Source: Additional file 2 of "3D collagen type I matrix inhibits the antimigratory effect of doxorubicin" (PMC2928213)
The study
The authors grow human fibrosarcoma HT1080 cells either on flat plastic (2D) or inside a three-dimensional gel of fibrillar type I collagen from rat tail tendon. They compare cell shape, movement, actin and adhesion-related proteins in the two settings, with and without low doses of the anticancer drug doxorubicin.

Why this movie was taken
It is part of the basic description of cells in the 3D gel; a companion movie shows cells in 2D. It is a single-panel, greyscale, transmitted-light time-lapse (apparently phase contrast) of living HT1080 cells embedded in the collagen gel, on an inverted microscope at 37°C and 5% CO2. No fluorescent marker is used, so grey levels and bright halos are optical contrast only. The caption names no drug, so the cells are presumably untreated, but this is not stated outright. There are 90 frames; frame interval, total duration and scale are not given, and no clock or scale bar is visible in the frames supplied.

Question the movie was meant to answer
What shape do HT1080 cells have inside a 3D collagen matrix, and how, if at all, do their shape and position change over time?

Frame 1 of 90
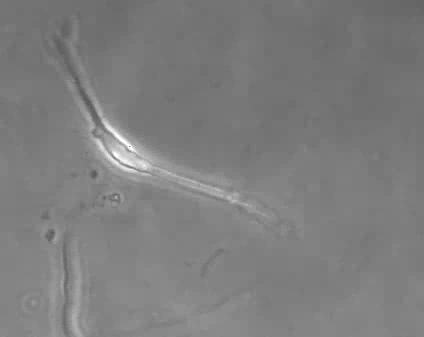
An HT1080 fibrosarcoma cell inside fibrillar collagen is gripped on all sides, so it cannot spread a broad, flat lamella as it would on plastic, and here it has taken a long, bipolar, mesenchymal form. The swollen middle probably holds the nucleus, the bulkiest and stiffest part to move through a fibre mesh. From it the cell extends two slender processes in roughly opposite directions, bent at the body, perhaps because they follow differently oriented fibres; the collagen itself is not resolved. One process ends in a small fork and the other in a faint, ragged tip, where the cell may be probing the matrix, though both ends blur as they leave the focal plane, as expected for a cell occupying depth. A second elongated cell, or part of one, lies nearby, out of focus.

In other work, HT1080 cells in collagen extend actin-driven protrusions, grip fibrils through integrins such as α2β1, pull with actomyosin, and use MT1-MMP to cut collagen that blocks the body. None of these molecules is labelled here.

The movie tests whether this shape is stable and whether the cell travels. One frame shows polarity along an axis, but not which end, if either, leads.

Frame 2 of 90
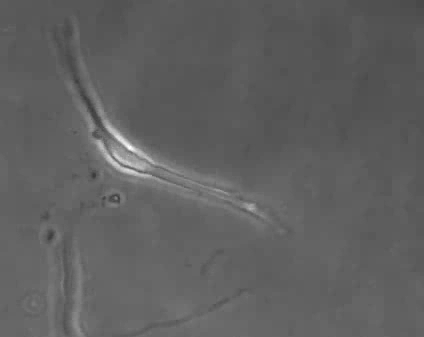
The cell holds its body in place while remodelling mainly its ends. The swollen middle and the bend have not measurably moved, so nothing yet shows the nucleus being pulled through the mesh. A small ring-like knob against the body's flank also persists, but it resembles the separate particles lying in the gel nearby and may not belong to the cell. In the longer process, a phase-bright thickening now lies nearer the tip, and the ragged end has become slimmer without clearly advancing. Cytoplasm or organelles may have flowed outward, or the cell may have withdrawn small side protrusions while keeping one. At the opposite end, one arm of the fork now looks more prominent than the other, which would fit trying two paths between fibres.

These changes are tentative: the whole field has darkened by about a quarter and a thin strand elsewhere in the gel, either a cell process or a collagen bundle, has sharpened, so illumination and focus have probably both shifted. Active tips on a stationary body would fit probing before traction, but neither end has become a clear leader.

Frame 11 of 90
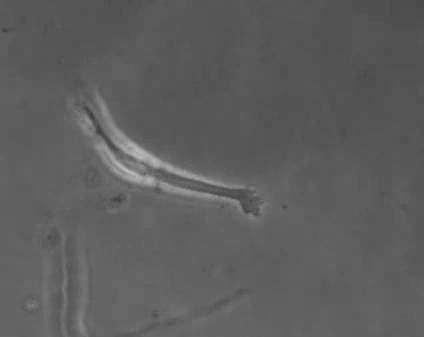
The cell shortens from its two ends in turn, giving the first hint of front and rear. The long, ragged process gives way first: over frames 2 to 6 it loses its faint tip, about a sixth of the cell's length, and sprouts a branched side arm, while the forked process still holds its reach. Then the roles swap. Between about frames 6 and 9 the forked process withdraws rapidly toward the body, its flank becoming lumpy, and slows after that, as expected if adhesions release suddenly and actomyosin gathers in slack membrane. As it withdraws, the opposite process drops its side arm, pushes partway forward again at a new angle and ends as a blunt, ragged fan. This fits actin-driven probing, with branches that fail to find a firm hold, or an open path, being abandoned; cytoplasm or membrane returned from the shrinking process may help the regrowth.

Small particles have blurred, so focus has drifted, but the shortening is too large and orderly to be focus alone. The body has slimmed in outline but hardly moved, so this is repolarisation rather than clear travel. The fan-tipped end is now the likelier leader, though it has not passed its original reach.

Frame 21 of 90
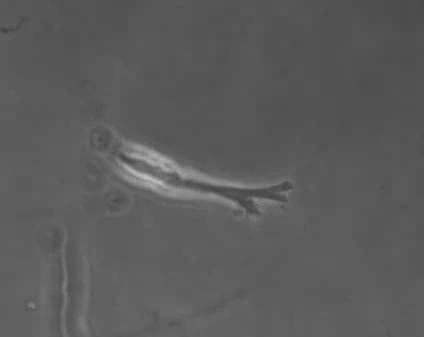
The cell has begun to travel toward its fan-tipped end, making that end the front and strengthening the earlier guess. The steps come in sequence. The fan first narrows into a spike that pushes forward; its gain then slows as it branches. Meanwhile the trailing process keeps shortening, most strongly late in the interval, and the swollen body moves forward. This fits actin-driven extension, new grip on collagen, then actomyosin pulling the nucleus and tail along.

The front now has three arms: a stalled lower branch and an upper one that has split at its tip, so the cell is probably testing several gaps between fibres. A small particle beside the arms has not visibly shifted, so local matrix pulling is not evident, though the particle may not be tied to the fibres.

A blurred, rounded body stays put as the tail withdraws past it. It lies where the small knob sat against the cell's flank at the start, so it is probably a particle in the gel that the cell had lain against, rather than membrane torn from the retreating tail.

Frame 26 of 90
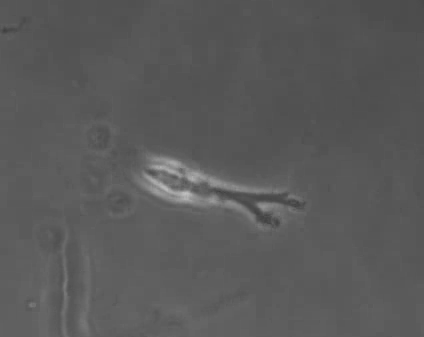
The cell keeps travelling, its rear now catching up with its front. The tail pulls away from the rounded body left in the gel, fastest early in the interval and then more slowly, and the swollen middle slides toward the fork. Because the rear gains more ground than the leading tips, the cell becomes shorter and more compact. This fits rear adhesions releasing while actomyosin pulls the body, and probably the nucleus, along arms that hold onto collagen.

The lower arm, which I called stalled, has resumed growth: it thickens, extends and ends in a ragged knob. The upper arm's split tip resolves into one main spike that bends and advances modestly, leaving a small stub. The three-armed front has thus become two rival arms of similar bulk, probably straddling an obstacle such as unresolved fibres. The body will probably have to follow one, but neither yet dominates.

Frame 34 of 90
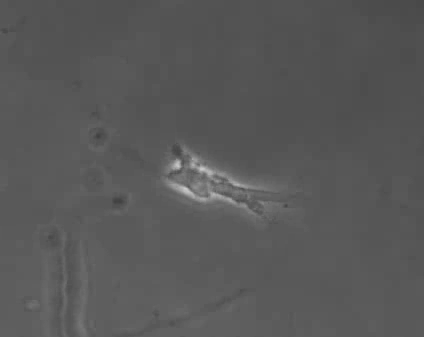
The cell is reopening its choice of direction: it grows a new side arm near the rear and abruptly gives up much of the lower front arm. The lower arm first lengthens and splits at its tip, then shortens sharply at the end into a lumpy stump, probably because its grip failed while actomyosin kept pulling. The upper arm keeps its reach, though it fades after a sudden focus change, so its dimming does not show withdrawal.

A bump on the body's flank grows into a thick, knobbed arm within a few frames, at steady focus, so it is a real protrusion, probably actin-driven. By the end it is somewhat shorter. Meanwhile the rear draws forward, mostly late, and the body shows two lobes with a waist, perhaps a nucleus squeezed between fibres. Travel has thus become mainly compaction, with polarity less settled.

The rounded body left behind now resolves as a compact particle like its neighbours, which supports reading it as debris in the gel.

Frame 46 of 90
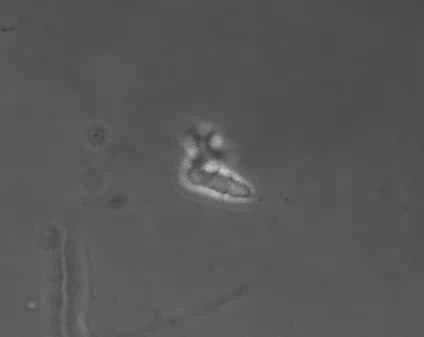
The cell switches polarity: it first commits to the upper front arm, then gives that arm up in favour of a side arm near its rear. The lower stump is absorbed early, leaving one smooth leading process that gains a little reach and ends in a frayed tip, probably still probing the collagen. The first side arm almost vanishes at the same time; a thicker one then grows from the same spot or just beside it, and splits into lobes. Only after this does the long process withdraw, slowly at first and then rapidly to a tapered stub, as expected if its grip fails and actomyosin contracts it.

The rear draws in by one more small step while the front arm still holds, then the body stops, so the cell has folded from a spindle into a compact L, with the former front now probably the rear. The new arm is blurred, perhaps climbing or descending through the gel, so its bright spots could be rounded lobes or optical halos.

A speck beside the old tip jumps slightly outward as the arm lets go, then drifts back. This could be recoil of matrix the arm had been pulling, but it could equally be a loose particle.

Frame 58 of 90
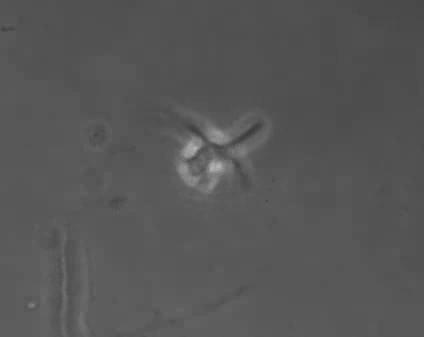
The cell completes its repolarisation and rebuilds itself as a rounded body carrying several arms on its new side. The old front's tapered stub is absorbed within the first few frames, confirming that end as the rear, probably through released adhesions and actomyosin contraction. A straight arm is already emerging from the new protrusive region before the stub has gone; it grows rapidly and then nearly stops lengthening, while an opposite arm keeps extending into a frayed tip. A third, curved arm emerges late from the same junction. This staggered growth fits actin-driven probing of separate gaps, with the cytoplasm returning from the stub probably helping to supply the new arms.

The body draws modestly toward the junction and its rear narrows late, but no arm dominates, so this is repolarisation more than travel. The bright spots now sit in the angles between arms, so my possible "lobes" were more likely halos.

The speck that had lain beside the old tip hops toward the arms, while two neighbours hardly shift; it is more likely a loose particle than a sign of local collagen pulling.

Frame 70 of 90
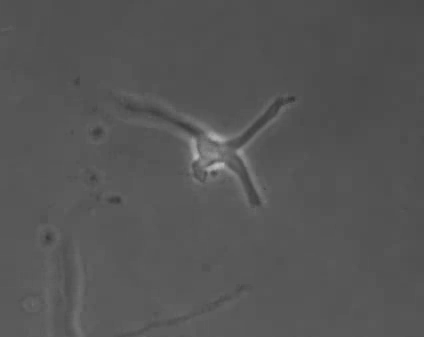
The cell pulls its body into the junction of its arms and becomes a stretched, three-armed form. Sharper focus after frame 58 shows that its rounded look there was partly blur. The rear lobe empties early as an oval, possibly the nucleus, appears nearer the junction. A small knob remains behind a narrow neck, probably a rear still held by adhesion or squeezed between fibres. The body then almost stops, although the arms keep changing.

The longest arm gains most of its reach early, then plateaus. In the straight arm, a swelling shifts outward as the tip branches, then smooths into a slender arm with a bent tip, as expected if cytoplasm fills a path opened by actin-driven probing. The third arm lengthens and thickens more steadily, briefly bearing a terminal knob before ending bluntly.

Three arms pulling against one another could explain the stalled body, but force is not measured. Nearby particles barely shift, adding no support for matrix pulling.

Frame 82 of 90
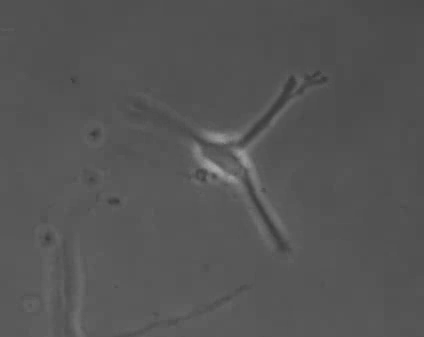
The cell advances its body toward the third arm, loosening the earlier stalemate. That arm elongates steadily into a slender, straight process and nearly stops only at the end. The body follows mostly late: its rear flank smooths and the oval, probably the nucleus, ends up elongated near the arm's base. Extension before body movement fits actin-driven protrusion, a new grip on collagen, then actomyosin pulling the nucleus.

The rear's narrow neck disappears and the body clears the knob, which stays put as a small granular remnant. This supports a held rear that has now released, though the remnant could be shed membrane or debris the cell had been touching.

The cell still keeps its options open. The straight arm splits early; one branch continues along its axis, while the angled one later lengthens into a ragged, probably probing tip. The opposite arm fades and perhaps shortens slightly, but it is leaving focus, so withdrawal is uncertain.

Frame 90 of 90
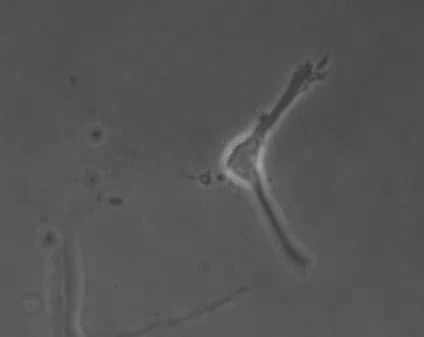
The cell settles its three-way contest by withdrawing the opposite arm, ending as a bent, two-armed form. That arm shortens rapidly, coming into sharper focus as it does, then its last stub vanishes into a rounded rear; so the fading I left uncertain at frame 82 did lead to real withdrawal. This fits adhesion release followed by actomyosin contraction.

The two remaining arms respond differently. The third arm stays at the same length until the lost arm is nearly absorbed, then gains length again. The straight arm's fine branches, by contrast, already extend while the opposite arm is withdrawing, and then hold their reach as the main shaft thickens and advances into its fork. Released tension, or returning cytoplasm and membrane, may help drive the later growth. The body shifts toward both arms and clears the granular remnant, which follows it only slightly, perhaps because it stays attached to the gel, to the cell, or to both.

Neither arm has won, so the direction remains open. Over the movie, this cell keeps an elongated, branching form for most of the time but repeatedly rebuilds its arms, its body moving in steps after protrusion and rear release.

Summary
An HT1080 cell in collagen explores with slender arms, then probably pulls its bulky, nucleus-bearing body along those that hold. At frame 1 it is a bent, bipolar spindle. One end shortens over frames 2–6; the other then withdraws and the first regrows, so by frame 11 a front and a rear are emerging. By frame 21 the front is branched, the tail is withdrawing and the body has begun to travel. During frames 21–34 the rear catches up, compacting the cell, and a new arm sprouts near it. The cell then repolarises: it abandons its old front (34–51) and builds three new arms (46–70), without the body clearly travelling back. The body moves into the arm junction, stalls, then advances as a rear knob separates (70–82). Finally one arm is absorbed, leaving a bent, two-armed cell (82–90). Actin-driven protrusion, integrin grip and actomyosin contraction explain this sequence from other work: HT-1080 adhesion to mammalian collagen depends on β1 integrin, mainly as α2β1 [PMC9966395], and their 3D migration needs Rho-kinase activity, as tested in a synthetic matrix [PMC3857815]. None is labelled here, and collagen fibres and force are not resolved.

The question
This movie answers the question clearly for one cell and partly for HT1080 cells in general. The cell is mostly mesenchymal: elongated, with a few slender arms and no broad, flat lamella, though it passes through a compact, rounder stage while repolarising (46–58). It changes from bipolar (frame 1) to a branched-front spindle (21), a compact, knobbed form (34), a three-armed form (70) and a bent, two-armed form (90). Its position changes too: between frames 1 and 90 the body moves by about two fifths of the cell's initial tip-to-tip length, in steps, most clearly at 11–34 and 70–90. Speed cannot be given without a scale or frame interval. Abrupt focus changes, at frames 30 and 59, hide movement in depth. In the companion movie, the single cell on plastic carries a broad, ruffling lamella behind which the nucleus shows plainly; it draws in its tail and flattens into a wide disc. So the slender-armed form goes with the 3D gel, though one cell per setting is a thin comparison. In other work, collagen fibre alignment strongly influences how HT-1080 protrusions orient [PMC4589685], so the gel's structure probably matters too.

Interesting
1. Arms may compete. One end regrows as the other withdraws (6–11), new arms grow as the old front is absorbed (46–51), and the third arm resumes growth only once the opposite arm is nearly gone (86–90). The rule is not strict, because the straight arm's fine branches extend while that arm is still withdrawing (82–85). Arms could share membrane, cytoplasm or tension. I am moderately sure of the timing but not of the cause. Laser-cutting one arm while tracking membrane tension, or partly inhibiting myosin, would test it.

2. The cell may leave material behind. The rear knob, whose outline is continuous with the cell at 59–70, ends as a separate granular remnant that follows the body only slightly (70–90). HT-1080 cells are reported to shed fragments in collagen [PMC3857815], but debris the cell had touched is still possible; the particle near the earlier tail was probably debris, since a knob already marks its place in frame 1. My confidence is low to moderate. Membrane and integrin labels, followed in 3D, would decide.

3. Motility may differ between neighbours. The elongated, out-of-focus object nearby, probably a cell, keeps its place and shape while the tracked cell rebuilds itself. It could be quiescent, trapped, or not a cell at all, so my confidence is low. Labelling nuclei and viability, imaging collagen by reflection and tracking many cells would test this.

